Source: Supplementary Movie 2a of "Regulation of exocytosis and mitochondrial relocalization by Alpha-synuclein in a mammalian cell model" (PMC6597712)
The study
The authors express human alpha-synuclein or its mutants in RBL-2H3 mast cells and test what it does to stimulated exocytosis of recycling endosomes, used as a stand-in for synaptic vesicle release.

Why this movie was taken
It is the empty-vector control. Live RBL-2H3 cells carry VAMP8-pHluorin (green) plus a low amount (5 µg) of empty pcDNA plasmid, with no alpha-synuclein. VAMP8 is a recycling endosome v-SNARE; pHluorin is quenched in mildly acidic compartments and fluoresces at neutral pH, as when exposed to the outside medium. Cells were sensitised with anti-DNP IgE. Antigen (1 ng/ml DNP-BSA) was added at 20 s and 50 mM NH4Cl at about 300 s, to neutralise all compartments and reveal the total reporter. Single-panel confocal movie, 175 frames. The printed clock starts at 0 s; the last frame reads "40 Sec + NH4Cl", probably time since NH4Cl addition, though this is not stated. Frame interval not stated. Scale bar 20 µm.

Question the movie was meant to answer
In control cells, does VAMP8-pHluorin fluorescence change after antigen, when and where, and how does it compare with the signal after NH4Cl?

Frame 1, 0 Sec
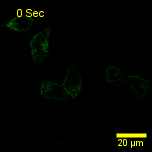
These RBL-2H3 mast cells are resting, with IgE already bound to their FcεRI receptors but no antigen yet to crosslink them. In mast cells generally, crosslinking triggers Lyn and Syk signalling and a calcium rise, and vesicle SNAREs such as VAMP8 then pair with plasma-membrane partners to drive fusion. Here VAMP8 carries pHluorin on its lumenal end, so the tag is quenched inside acidic vesicles and lights up when fusion opens it to the neutral medium. In RBL-2H3 cells this reporter marks recycling endosomes but also secretory granules (PMC4133723). Antigen will test regulated fusion; NH4Cl will later reveal the hidden reporter, giving a total against which release can be judged.

At 0 s six cells glow weakly and at least one more is barely above background, as expected if most of the VAMP8 sits in acidic compartments. The thin, broken outline of each cell is probably VAMP8 already at the surface, left by constitutive recycling and awaiting retrieval. The brightest cell also holds a cluster of puncta along one side of a darker region, probably the nucleus, and its upper-left neighbour has a similar store at its tapered pole; these may be vesicles that are only mildly acidic, or reporter in the near-neutral secretory pathway. Cells differ in brightness, probably through transfection level, so each is best compared with its own baseline.

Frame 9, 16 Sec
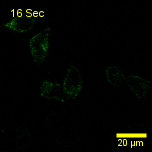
The cells are still at rest: antigen is not due until 20 s, and VAMP8-pHluorin shows no sustained rise in any cell. Reporter delivery to the surface and its removal are therefore roughly balanced, or both are too slow to register in 16 s. Most of the outlines persist without steadily brightening. The faint edge where the two touching cells meet is patchier at 16 s, but at this signal level that could be noise or a small focus shift.

In the brightest cell, the cluster beside the probable nucleus stays in place while its individual puncta change from moment to moment. They may be endosomes moving in and out of the thin optical section, although detector noise contributes. A lone spot that comes and goes cannot be called fusion here. This flicker sets the baseline: an antigen response should be a rise that outlasts it, especially along the cell edges if vesicles are fusing there.

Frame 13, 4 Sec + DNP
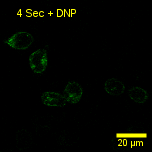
Antigen has now reached the cells, but VAMP8-pHluorin does not yet report exocytosis. At 18 s, as antigen was going in, the outlines briefly gave way to dim, mottled patches, as if the section grazed the cell tops. Outlines and internal puncta then return at 0–2 s after DNP-BSA much as they were at rest, only 2–3 µm displaced. By 4 s all the cells look rounder, with crisper rims and somewhat brighter puncta, but they changed together within one 2 s step while the field shifted again, by about 10 µm for the brightest cell and less for those scanned later. Adding antigen probably moved the dish and the section now cuts higher through the cell bodies, above their spread, tapering bases; six separate cells would hardly contract and drift in unison so fast.

The section now shows a cleaner dark centre, probably nucleus, with reporter-bearing compartments around it, including one in each touching cell. The brightest of these were already visible just before the shift, so they need not be new fusion sites. Any response will need to outlast such jolts; in other RBL-2H3 work the delay to calcium mobilisation after antigen also varies from cell to cell (PMC3609784).

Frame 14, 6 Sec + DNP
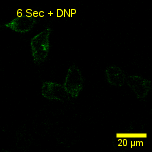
The VAMP8-pHluorin gain seen at 4 s has not lasted, so the cells still show no exocytic response. Rims and most puncta dim together in nearly every cell by 6 s. Retrieval and reacidification of freshly fused vesicles would be unlikely to do this so uniformly within 2 s, which strengthens the view that the brightening was a change of section.

The cells have also moved back together, by up to about 10 µm, far faster than mast cells crawl. They now lie within about 0.5 µm of where they were at rest, and their tapered ends have returned, so the elongated shapes are the cells' own spread outlines and the section is again near the resting one.

The brightest cell keeps its cluster beside the probable nucleus, consistent with a standing endosomal or secretory pool that the jolt only displaced. With position and shape restored, the cells before antigen are a fair baseline for what follows.

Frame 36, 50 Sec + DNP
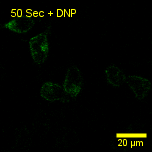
Fifty seconds after antigen, VAMP8-pHluorin still reports no clear exocytosis. All the cells drift up together by about a tenth from 6 s to roughly 30 s and then hold level. Such a small, shared gain better fits slow settling of focus than fusion, although a little extra delivery cannot be excluded; bright spots in the brightest cell come and go within the resting flicker. FcεRI signalling may already be under way, but this reporter sees only its outcome at fusion, and a slow start would fit the low antigen dose. A few fusions balanced by retrieval or bleaching could also go unnoticed.

Inside the cells, the reporter pool beside the probable nucleus persists. The right-hand cell of the touching pair gains a lasting haze at its lower end, about half as bright again as at 8 s, without a matching rise at its rim. Recycling endosomes gathering there or entering the section would explain this better than surface fusion.

The brightest cell and the left-hand touching cell gradually lose their tapered ends, through early cell rounding or slow focus drift, although the cells keep their positions.

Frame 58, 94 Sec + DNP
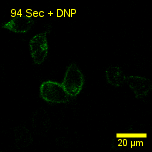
The touching pair now begins a sustained exocytic response: VAMP8-pHluorin builds up along the cell edges, probably as vesicles fuse and expose the tag to neutral medium. The left-hand cell leads, from about 70 s after antigen, and the right-hand cell follows from about 80 s; by 94 s the rim signal is about three times its earlier level in the first and more than double in the second. Their broken outlines are nearly continuous, and the boundary between them is clear. VAMP8 spreading within the membrane after many small fusions would explain the smooth rims, although no single fusion is resolved. Two very faint cells below the pair also start to gain outlines, from about 86–90 s.

A focus change alone fits poorly, because these cells respond in sequence while the brightest cell keeps its perinuclear pool and the others show no lasting rim gain. In other RBL-2H3 work, antigen-evoked calcium rises also vary widely between individual cells (PMC3609784), so each cell here is probably reaching its calcium threshold at a different time. The right-hand cell's lower haze persists as its rim brightens, so the movie does not show that store emptying onto the surface.

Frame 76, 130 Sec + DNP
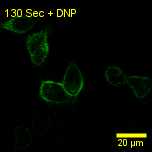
Exocytosis is spreading from the touching pair to most of the field, each cell starting on its own schedule. In the pair, VAMP8-pHluorin at the rim rises by a further 40% or so after 94 s and then levels from about 118 s, when delivery may be nearly matched by retrieval, spreading or bleaching. The two very faint cells below complete most of their rise by about 114 s, so at least eight cells express the reporter, not six. The right-hand pair, speckled at 94 s, starts almost together, at about 116–118 s, and the upper-left cell at about 120 s.

The brightest cell starts at about 107–112 s, its edge strengthening while the perinuclear pool becomes harder to separate from the bright margin beside it. Over the same seconds its upper body widens from about 11 to 13.5 µm and its outline roughens, probably through the ruffling and spreading that FcεRI signalling drives through actin in RBL cells, with fused vesicles perhaps adding membrane. A section nearer the base could contribute to this widening, but would not easily explain the staggered, lasting rim gains elsewhere.

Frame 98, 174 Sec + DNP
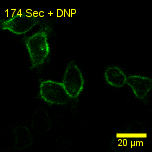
Exocytosis now favours the late responders, while the earliest creep upward. In the brightest cell, VAMP8-pHluorin concentrates into a sharper, more continuous rim from about 138 s. Its upper-left neighbour completes most of its rise by 152–160 s, when its lower edge becomes crisp. Both cells of the right-hand pair follow the same course, and the rounder cell closes its outline by 174 s. Another very faint cell, at the field's lower right, begins to show an outline from about 145 s. Vesicles reaching the surface could explain the sharper rims, although a small shape change may contribute in the upper cells.

The touching pair gains only about another tenth at its rims, so retrieval with reacidification, or bleaching, probably now nearly equals delivery. The still-bright rims show that most exposed VAMP8 has not been re-quenched.

In the brightest cell, the perinuclear pool narrows to a compact spot that persists from about 152 s, probably remaining vesicular or secretory reporter rather than surface fusion. The cell keeps spreading, from about 13.5 to 15 µm across its upper body, and its wispy margins fit continued ruffling.

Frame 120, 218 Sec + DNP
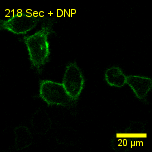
Exocytosis has levelled in most cells, but not in all: VAMP8-pHluorin holds steady in the upper-left cell, the right-hand pair and the first two faint cells, and creeps up by a few per cent in the touching pair, while the brightest cell still gains about a tenth of its total and more at its edge. The faint cell at the lower right also continues to rise, and another beside it is only now acquiring an outline. Where signal is flat, delivery is probably matched by retrieval and reacidification, or fusion has slowed while exposed VAMP8 remains at the surface. Bleaching could hide a small continuing gain, so a plateau does not prove that the releasable pool is exhausted.

The cell surface is still remodelling. The brightest cell spreads a further micrometre across its upper body as its wispy margins shift and its lower edge frays, so membrane delivery and spreading may still be coupled there. The right-hand touching cell's pointed upper end becomes blunter and rougher. In the rounder right-hand cell, a short internal arc near a notch in the rim stays in place, perhaps a membrane fold crossing the section.

The brightest cell's compact perinuclear spot changes shape but persists, so some reporter there remains unquenched. NH4Cl is still needed to show how much is hidden.

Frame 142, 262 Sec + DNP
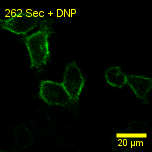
Most cells stay on their exocytic plateau, with VAMP8-pHluorin spread along the rims, but the brightest cell still gains about 6% in total and more at its edge. The touching pair holds within a few per cent and the triangular right-hand cell dims slightly, so retrieval with reacidification, or bleaching, at least matches any remaining delivery there. Exposed VAMP8 is therefore cleared slowly, if at all, over these 44 s. The faint lower-right cell is still rising.

The cell cortex keeps remodelling. In the brightest cell, the frayed lower end becomes blunter and more squared from about 240 s, the cell lengthens by about 2 µm, and its upper edge is straighter by 262 s, consistent with continued actin-driven ruffling and spreading; its slow gain may be membrane arriving as it spreads, or spread membrane entering the section. In the rounder right-hand cell, the internal arc becomes a compact, persistent spur reaching inward from the notch. That continuity favours a surface fold, though an endosome lying beneath it is possible.

The brightest cell's perinuclear spot loses its sharp peak, but the signal of its surroundings is unchanged. Its vesicles have probably rearranged within the same region; with no local loss, delivery to the surface or acidification is not shown.

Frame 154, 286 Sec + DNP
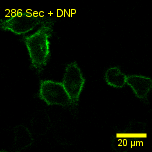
Surface VAMP8 is close to level in most cells as NH4Cl becomes due, and no sudden, general brightening yet indicates neutralised compartments. Rims stay bright relative to the cell interiors. The touching pair and the upper-left cell slip by 2–4% and the right-hand pair holds, which retrieval with reacidification or bleaching could explain, while the brightest cell gains another few per cent. This frame therefore gives a useful reference for the end of the antigen response, although it shows net exposed reporter rather than all the fusion that has occurred.

The cell edges keep changing shape. The brightest cell's squared lower end narrows and frays again, while the triangular cell's lower tip becomes blunter, probably through continued actin remodelling. In the rounder cell, the inward spur dims by about a tenth and shortens toward the notch, which fits a flattening surface fold, though it could be leaving the section.

The brightest cell's perinuclear spot flickers but persists in the same place, so its store has not emptied.

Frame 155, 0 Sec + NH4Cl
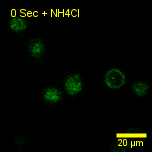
The cells do not yet reveal their hidden acidic pool. NH4Cl addition has probably jolted the focus upward, so the section now grazes the tops of most cells. Their rims give way to small, mottled patches, and the touching pair appears separated, as expected if the slice passes above their shared contact. The mottling is probably VAMP8 in the ruffled upper membrane seen face-on, perhaps with endosomes just beneath.

Neutralised endosomes filling the cytoplasm would not explain this change, because NH4Cl should leave already exposed VAMP8 bright at the rim. Nor would several cells be likely to shrink and detach together so abruptly.

The rounder right-hand cell is the informative exception: it still shows a closed rim and dark interior, so it probably stands taller and is cut through its body. Its notch and spur are absent at this level. One internal spot could be a neutralised endosome, but no wider set of compartments has lit up. Brightness here cannot be compared directly with the 286 s plateau.

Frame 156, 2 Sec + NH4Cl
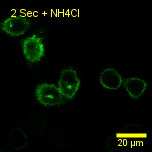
VAMP8-pHluorin now marks compact compartments inside three cells, which may be the first acidic endosomes neutralised by NH4Cl. Each touching cell has a bright body in its lower half, and the upper-left cell a smaller spot near its rim. In mammalian cells generally, NH3 crosses membranes and takes up lumenal protons within seconds, so pHluorin can brighten without fusion. Clustered recycling endosomes are likely candidates, although near-neutral Golgi reporter brought into the section could look similar.

The section has dropped back through the cell bodies, so the returning rims and the pair's restored contact are not new exocytosis, and the cells had not separated. The brightest cell's thick rim and mottled interior suggest a more oblique cut, which hides whether its perinuclear spot persists.

The right-hand pair keeps dark interiors, and the rounder cell's spot from 0 s is gone, weakening its reading as a neutralised endosome. Any unmasking is therefore partial, and a lasting rise in a steady plane is still needed.

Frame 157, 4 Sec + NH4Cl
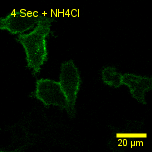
The cells still give no clear sign that NH4Cl has unmasked the acidic pool: compact VAMP8-pHluorin bodies are lost from both touching cells and the upper-left cell, and no broad set of compartments replaces them. Reacidification is unlikely with NH4Cl present, so the section has probably dropped below these bodies toward the cell bases. They could still be neutralised endosomes or near-neutral Golgi reporter higher in the cell, so the 2 s reading stays unproven.

The cells reveal their spread, adherent shape here. The brightest cell and the right-hand touching cell taper again, and the triangular cell extends broad processes, too much growth for 2 s. The rounder cell's footprint is smaller than its body at 2 s, supporting the idea that it stands tall. Faint, mottled interiors probably show basal membrane cut nearly face-on.

The brightest cell has several small puncta inside, possibly neutralised endosomes, but they need to persist and brighten in this plane.

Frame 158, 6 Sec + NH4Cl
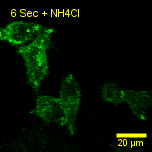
NH4Cl may now be unmasking part of the acidic pool, because VAMP8-pHluorin rises inside the cells rather than at their rims. In the brightest cell, the small puncta seen at 4 s lie where a larger, brighter cluster now stands, the first internal signal to persist and strengthen since NH4Cl. The upper-left cell also shows bright bodies beside a darker centre, perhaps its nucleus, so these are more likely endosomes or Golgi than basal membrane seen face-on.

Focus still confounds the reading. The cells are displaced together by about 8–11 µm, the lower ones furthest, as if the dish moved during the scan, and rims fade into mottled interiors, most clearly in the touching pair. Neutralisation alone would not dim exposed VAMP8, so the section probably also cuts nearer the adherent base. Bright patches at the tapered tips, including the triangular cell's, could be basal membrane or folds as well as endosomes.

The rounder right-hand cell gains little, so unmasking is uneven or still incomplete. A settled plane is needed to estimate the total pool.

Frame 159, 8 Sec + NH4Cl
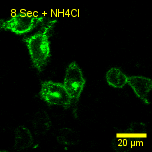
NH4Cl has now probably neutralised a large hidden pool of VAMP8. Compact bodies beside the dark, probable nuclei of the brightest cell, its upper-left neighbour and both touching cells outshine most of their rims. The cells are back within 1 µm of their positions at 286 s, with rims and dark centres visible together, and the pair's interiors held no such bodies then. Near-neutral Golgi reporter should have shown then too, so focus alone is a weaker explanation, although the focal depth may not match exactly.

The pair's bodies lie where they were at 2 s, so those were probably the same clustered vesicles, lost at 4 s only because the section dropped. In the brightest cell, the bright body beside the nucleus probably includes the standing perinuclear pool, now more fully unquenched.

Every expressing cell gains: signal is about 1.6 times its 286 s level in the rounder and triangular cells, about twice in the touching pair and about three times in the upper-left and faintest cells. Smaller puncta mark the rounder and faint cells, and rims brighten too, probably from neutralised vesicles too close beneath the membrane to resolve. Antigen therefore seems to have released only part of the reporter.

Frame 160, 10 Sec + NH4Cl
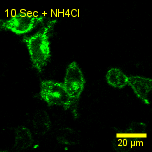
NH4Cl's unmasking of the acidic VAMP8 pool now holds for a second frame with the cells in place, which supports neutralisation over a passing focus effect. In the brightest cell, the body beside the probable nucleus enlarges until it nearly merges with the adjacent rim. The upper-left cell's internal store, toward its tapered left side where a weaker one stood at rest, also brightens. Neither gain needs fusion: NH3 can neutralise the vesicles where they sit, and clustered recycling endosomes are the likely source.

The touching cells diverge. The left-hand cell keeps its compact body amid brighter surrounding puncta, while the right-hand cell's body dims and breaks into a granular patch. Its endosomes are unlikely to reacidify in NH4Cl, so they are probably partly leaving the section; stronger signal in the pair's lower tapered processes suggests a slightly more basal cut.

The rounder and triangular cells gain as well, as discrete puncta and brighter interiors rather than one perinuclear body, and the triangular cell's lower tip now holds one of the brightest spots in the field. Stores are therefore arranged differently between cells, and the total may not yet be fully revealed.

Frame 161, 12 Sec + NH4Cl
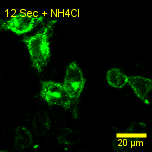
NH4Cl is still unmasking the acidic VAMP8 pool, and the largest gain is in one compact perinuclear body in several cells. With the cells held in place, this body brightens in both touching cells and broadens against the adjacent rim in the brightest cell, while most rims gain little from 10 to 12 s. That pattern fits NH3 neutralising compartments where they sit, rather than new fusion. The right-hand touching cell's body, granular at 10 s, is compact and brighter than before, so its dip was probably a brief focus change.

A single cluster beside the nucleus is typical of recycling endosomes gathered near the microtubule-organising centre in many mammalian cells. The Golgi usually lies there too and is mildly acidic, so it could also brighten in NH4Cl; my earlier argument against Golgi reporter was too strong. Some of this "total" may therefore not be releasable by antigen.

The rounder and triangular cells show no comparable perinuclear body. Their store appears as scattered puncta, plus the bright spot at the triangular cell's tip; a perinuclear cluster could lie outside the section.

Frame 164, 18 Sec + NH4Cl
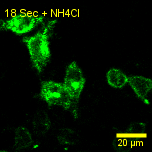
Unmasking of the clustered acidic pool is slowing: from 12 to 18 s the perinuclear VAMP8-pHluorin bodies in the brightest cell and both touching cells stay in place and brighten by only another tenth or so, with total signal near its peak by 18 s. A levelling within 20 s fits rapid NH3 entry, although a third or more of each body is at display saturation, which hides further gain.

Signal also fills in more diffusely. The brightest cell's cytoplasm becomes hazier toward its lower end, its upper-left neighbour thickens inside, and the touching pair's interiors grow grainier. Scattered vesicles neutralising more slowly could contribute. However, the dark nuclear areas of the brightest and right-hand touching cells also fill in, where VAMP8 vesicles should be absent, so light from bright stores above or below the section, or a slight focus drift, probably explains part of the haze. The left-hand cell's dark centre does not fill in further.

The rounder and triangular cells keep distinct rims, and their internal puncta hold their places from frame to frame. Each cell's signal is now about twice its 286 s level, so their hidden store is substantial, only more scattered.

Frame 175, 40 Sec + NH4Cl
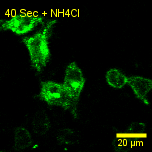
The neutralised VAMP8 pool has reached a plateau: from 18 to 40 s, the perinuclear bodies in the brightest cell and both touching cells keep their place and size, and whole-cell signal falls only a few per cent, probably through bleaching. NH4Cl is evidently still holding lumenal pH up, and proton pumping has not visibly re-quenched the tag, although display saturation could hide small changes. The dark nuclear areas of the touching pair remain recognisable, so any drift suspected at 18 s has not continued. The rounder and triangular cells keep bright rims with persistent scattered puncta.

In these control cells, then, antigen raised VAMP8-pHluorin mainly at the rims, after a delay and at different times in each cell, whereas NH4Cl raised it in every expressing cell, to about twice the pre-NH4Cl level or more, as concentrated perinuclear stores in some and scattered puncta and brighter rims in others. Antigen therefore left a substantial acidic pool in all of them. That pool may combine vesicles that never fused, VAMP8 retrieved after fusion, and some Golgi reporter, so it gives at best a net exposed fraction, not the fraction that ever fused.

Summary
VAMP8 rides on recycling endosomes, and in RBL-2H3 cells also on secretory granules (PMC4133723), where acid quenches its pHluorin tag. Fusion exposes the tag to neutral medium, while NH4Cl neutralises compartments without fusion. At rest (0–16 s), the cells showed weak, broken rims and, in the brightest cell, a perinuclear cluster. Antigen addition jolted the focus at 18 s and again 4 s after antigen, but produced no clear exocytic response for about 70 s; only a small gain shared by all cells appeared.

The left-hand touching cell then gained a brighter rim from about 70 s after antigen and its partner from about 80 s. Two faint cells followed at 86–90 s, the other four main cells at about 107–122 s, and further faint cells later still, consistent with FcεRI signalling reaching its fusion threshold at different times. Each measured cell rose about two- to threefold. Most rims levelled by 160–218 s and held to 286 s, while the brightest cell spread and kept gaining slowly. Delivery was probably balanced by retrieval or bleaching, or had slowed.

NH4Cl addition disturbed focus for about 6 s. From 8 s, back in register, every expressing cell brightened, most strongly in perinuclear stores of the upper-left cell, brightest cell and touching pair; signal levelled by about 18 s and persisted to 40 s.

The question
Yes: VAMP8-pHluorin rises after antigen, mainly along cell edges, starting between about 70 s and 120 s in the main cells, then largely plateaus. Comparing 0 s, 94 s and 286 s shows this clearly. NH4Cl then raises signal a further two- to fourfold, mainly inside (8–40 s), so the total exceeds the antigen-exposed signal in every measured cell.

Using the rise after antigen divided by the rise after NH4Cl, both above the level just before the response, about 40% is exposed in the brightest, rounder and triangular cells, just over a quarter in the touching pair, and under a fifth in the upper-left and faint cells. Saturation makes these ceilings in the bright cells, and focus, Golgi reporter and retrieved VAMP8 mean they are net exposure in one section, not release fractions. Single fusions are unresolved. There is no antigen-free recording, but in the companion movie cells with low wild-type alpha-synuclein show almost no rise after the same antigen and a strong one after NH4Cl, so handling and illumination alone need not produce the rim gain.

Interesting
1. Neighbours start together. The touching pair, the two faint cells, the two right-hand cells and the two upper-left cells each begin within about 10 s of one another, whereas starts across these eight cells span about 50 s. Contact, secreted ATP or uneven antigen arrival could each do this; with four pairs in one field, confidence is low to moderate. Calcium imaging of many cells with ATP-receptor or gap-junction blockers, under uniform perfusion, would test it.

2. Internal reserve is arranged differently. After NH4Cl, a large perinuclear body outshines most of the rim in four cells, but the rounder and triangular cells double their signal through scattered puncta and brighter rims. Vesicle position, expression or Golgi content may differ. I am fairly confident of the difference in this section, not its cause. Z-stacks with Rab11, transferrin, granule and Golgi markers would separate these.

3. The brightest cell starts to spread as its VAMP8 rises, from about 11 to 16 µm across its upper body between 90 and 218 s, and is still gaining signal at 286 s while other cells are level. Vesicle fusion may supply membrane for spreading, or spreading may simply bring more membrane into the section. Confidence is moderate. LifeAct imaging, Rac inhibition and an external acid quench to measure retrieval would test it.

